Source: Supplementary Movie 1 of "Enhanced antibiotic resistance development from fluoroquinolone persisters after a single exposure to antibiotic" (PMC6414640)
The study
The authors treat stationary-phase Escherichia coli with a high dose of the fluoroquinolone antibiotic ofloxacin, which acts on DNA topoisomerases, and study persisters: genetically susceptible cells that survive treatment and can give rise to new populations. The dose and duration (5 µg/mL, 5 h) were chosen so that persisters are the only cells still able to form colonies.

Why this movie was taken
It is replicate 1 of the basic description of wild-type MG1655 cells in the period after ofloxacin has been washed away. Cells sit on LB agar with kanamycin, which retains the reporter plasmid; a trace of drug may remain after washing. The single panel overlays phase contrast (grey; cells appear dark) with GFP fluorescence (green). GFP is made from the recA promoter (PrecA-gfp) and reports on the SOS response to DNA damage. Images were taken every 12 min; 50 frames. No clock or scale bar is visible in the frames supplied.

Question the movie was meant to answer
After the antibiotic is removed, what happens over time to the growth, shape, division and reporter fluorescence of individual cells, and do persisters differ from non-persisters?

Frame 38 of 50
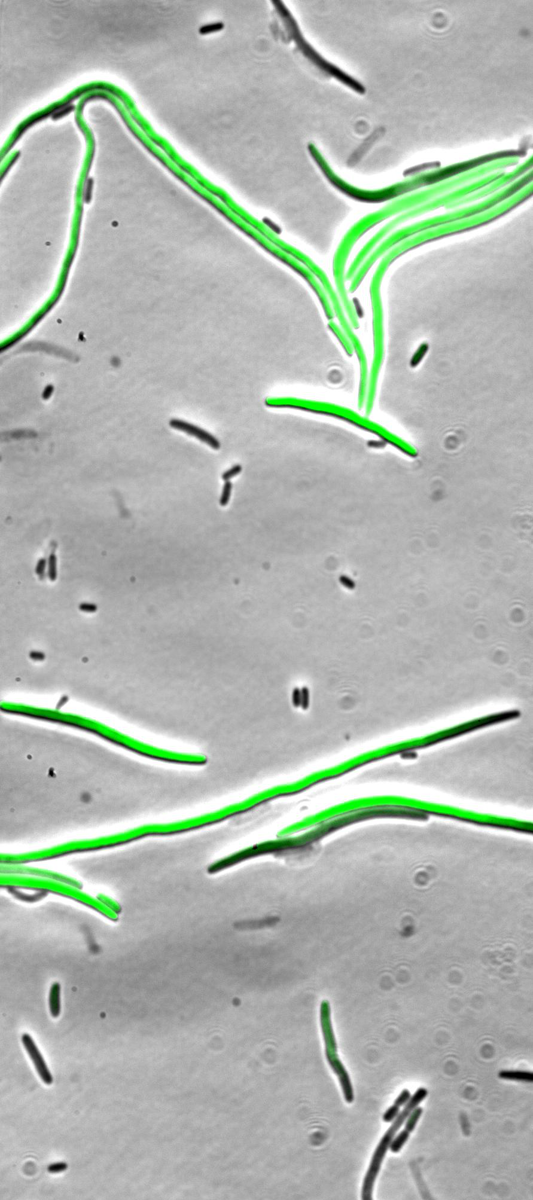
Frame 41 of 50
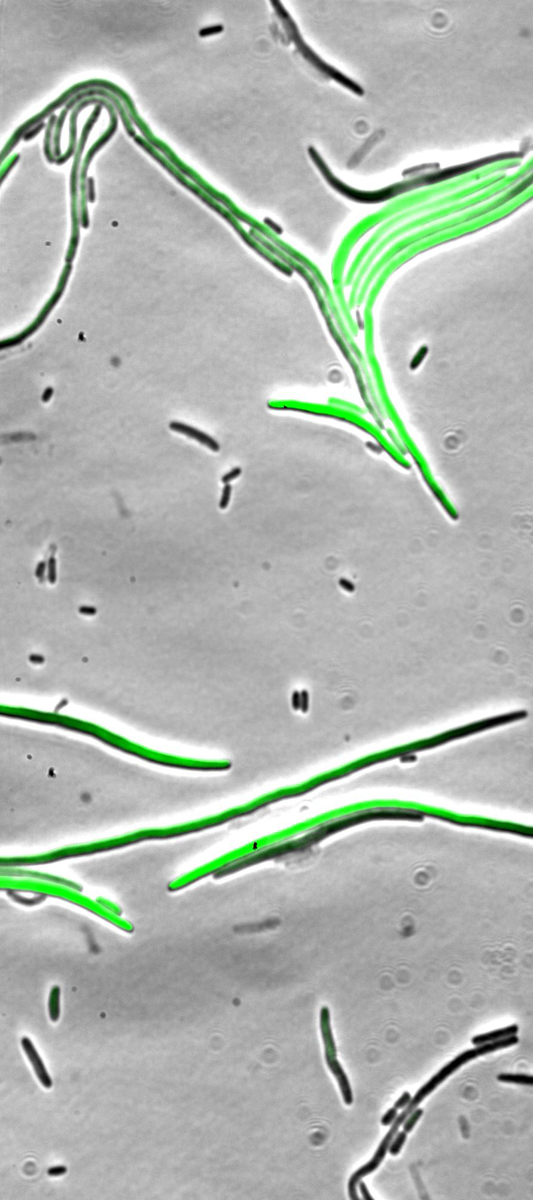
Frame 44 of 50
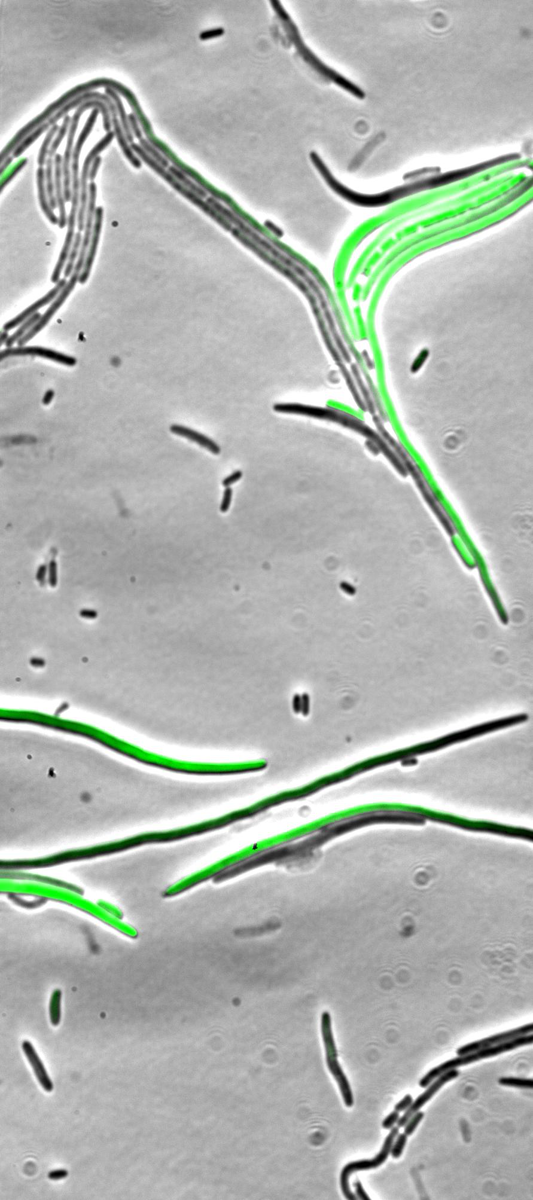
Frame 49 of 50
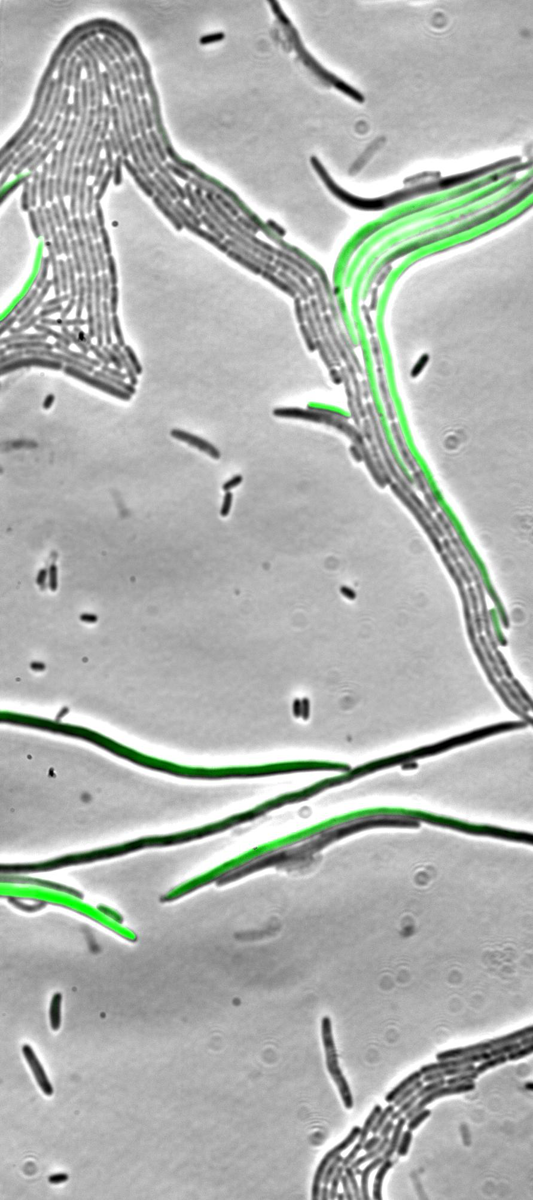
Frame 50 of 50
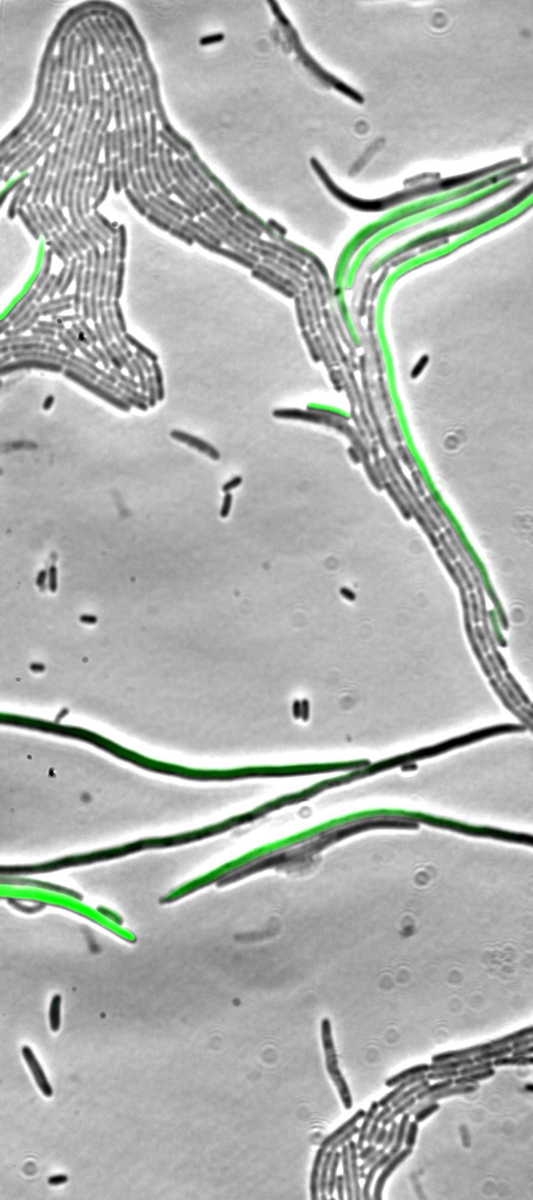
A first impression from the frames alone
A filament looks fragmented, becomes continuous again, then empties along its whole visible length. The strand breaks into dense pieces with pale gaps around frames 42-45, while adjacent strands stay continuous, so defocus alone is a poor explanation. It looks nearly continuous at frame 47, slightly beaded lower down at 48, bright and continuous at 49, and pale by 50. Its lower end also appears to reach further between frames 45 and 47, by growth or drag. Completed septa should not reopen, so reversible cytoplasmic shrinkage inside one envelope (plasmolysis-like, turgor loss) is plausible. Whole-length emptying suggests one compartment. Reversible turgor failure before lysis would be a new intermediate in delayed death.

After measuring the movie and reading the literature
One damaged bacterial filament clumps, refills, then empties
After a DNA-damaging antibiotic was washed away, the contents of one very long E. coli cell twice appeared to clump into dense pieces and fill out again, and about an hour later the whole visible cell emptied.

What could not be tested comes first. These files have no membrane marker, the green overlay is clipped in the bundle, and frames are 12 min apart. Whether one envelope surrounds the pieces, whether turgor was lost, and why, are inferences. The claim rests on one filament in Movie 1 and one in Movie 2.

Long SOS-positive filaments keep growing for hours after ofloxacin is removed, and some then disappear. In one strand of the right-hand bundle, phase contrast is smooth at frame 41, dark with pale gaps at 42, nearly continuous at 43, strongly broken at 44, half refilled at 45 and continuous at 46-47. Mean phase runs 107, 53, 81, 60, 89, 105 over frames 41-46 while the strand below stays at 93-113. The reader's single episode is therefore two. Frame 48 also looks beaded, but its numbers do not separate it from the frames around it, so I do not count it. At 50 the strand is gone along its visible length, leaving a pale band.

Measured length is flat at 264-266 px over frames 43-45, then 295, 320 and 313. This suggests a stall and then lengthening, but ends were placed by hand and part of the tip's advance is sliding. Adjacent lanes become slightly paler when the strand darkens, probably a halo effect, and image sharpness rises over the window without alternating.

In Movie 2 a green filament is broken by gaps at frame 44 but continuous at 43 and 45, and a continuous strand remains in that place to 49. It darkens at three heights measured and hardly at two others. A coil is a probable further case. The controls were only sampled.

Closed septa do not reopen, and simple gaps would not darken the pieces between them. Reversible condensation of the cytoplasm is the best reading, about 70%. A filament sliding into the lane remains the main rival.

The source figure shows the bundle at 468 and 540 min, frames 40 and 46, both continuous; loss of opacity was a tracking stop rule. I did not view Supplementary Fig. 4. Wong et al. (PMC8055701) described condensation and lysis under ciprofloxacin but called it irreversible, and saw length oscillations under kanamycin, which is in these pads. What is left as new is unforced reversal, repeated in one filament and seen once in another. Imaging every 10-30 s with membrane and periplasmic markers, with and without kanamycin, would settle it.

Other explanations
1. Septation into short cells, then another filament sliding into the lane (15%). For: the bundle slides, tips move tens of px per frame, and short persister daughters move in beside it. Against: the upper end and lane are followable from 43 to 48, 43 and 45 are half-filled, and the pieces darken. Excluding it needs a membrane dye; not available.

2. Focus, overlap or display artefact (5%). For: sharpness changes and GFP is clipped. Against: seen in phase; the strand two lanes above is steady.

3. Drying or an osmotic change in the pad as sole cause (4%). Against: one strand in the bundle responds.

4. Squeezing or buckling in the growing bundle as sole cause (6%). For: all cases found are in crowded bundles or coils. Against: equally crowded strands do not bead.

Causes within the favoured reading cannot be separated: drug- or ROS-linked membrane damage, an SOS-induced membrane toxin such as TisB (abstracts only), contact stress, or kanamycin in the pad. PMC8055701 reports about 20-min length oscillations under kanamycin. Bright GFP suggests the plasmid is present but does not exclude kanamycin.

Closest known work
PMC8055701 (opened; Wong et al. 2021). Same: fluoroquinolone-treated E. coli whose cytoplasm fragments and darkens with phase-light gaps, most condensed cells (~90%) later lysing; kanamycin-treated cells show about 20-min length oscillations, interpreted as swell-burst cycles. Differs: ciprofloxacin condensation is called irreversible, with elongation ending at condensation and no recovery after washout; the only reversal in the passages read was brief, in about 10% of condensed cells after a forced hypo-osmotic shock, without elongation. Left as new: reversal without an imposed shock, twice in one filament with later lengthening, and once in a second filament, hours after ofloxacin removal. Their cells were log-phase; these were treated in stationary phase, and this pad contains kanamycin.

PMC6414640 (source, opened by keyword): same movie, not described.

PMC11997105, PMC8145889, PMC2826370 (abstracts only): TisB and depolarisation or persistence after DNA damage; no shrink-refill cycles in the abstracts.

PMC3869158 (abstract only): single-cell lysis and GFP loss under bursting stress; not cycles.

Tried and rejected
GFP concentration during condensation: green channel clipped.
Automatic tracing of the whole strand: left the strand at the bend in several frames; only the upper window was used. Lengths use hand-placed ends, frame 42 discarded.
A third episode at frame 48: withdrawn as a claim; the numbers do not separate it from 47 and 49.
A cycle count for Movie 2: only one event per filament is clear. In the coil, gaps open at 40, one lane reads 113 at 39 and 54 at 41, and most gaps close by 44-45, but lane identity is uncertain and one gap persists to about 47.
Literature: ten searches returned no report of unforced reversal after a fluoroquinolone; title and abstract matching in open papers only.
Not done: frame-by-frame scan of control movies, count of all filaments at risk, a bead detector run on every filament.

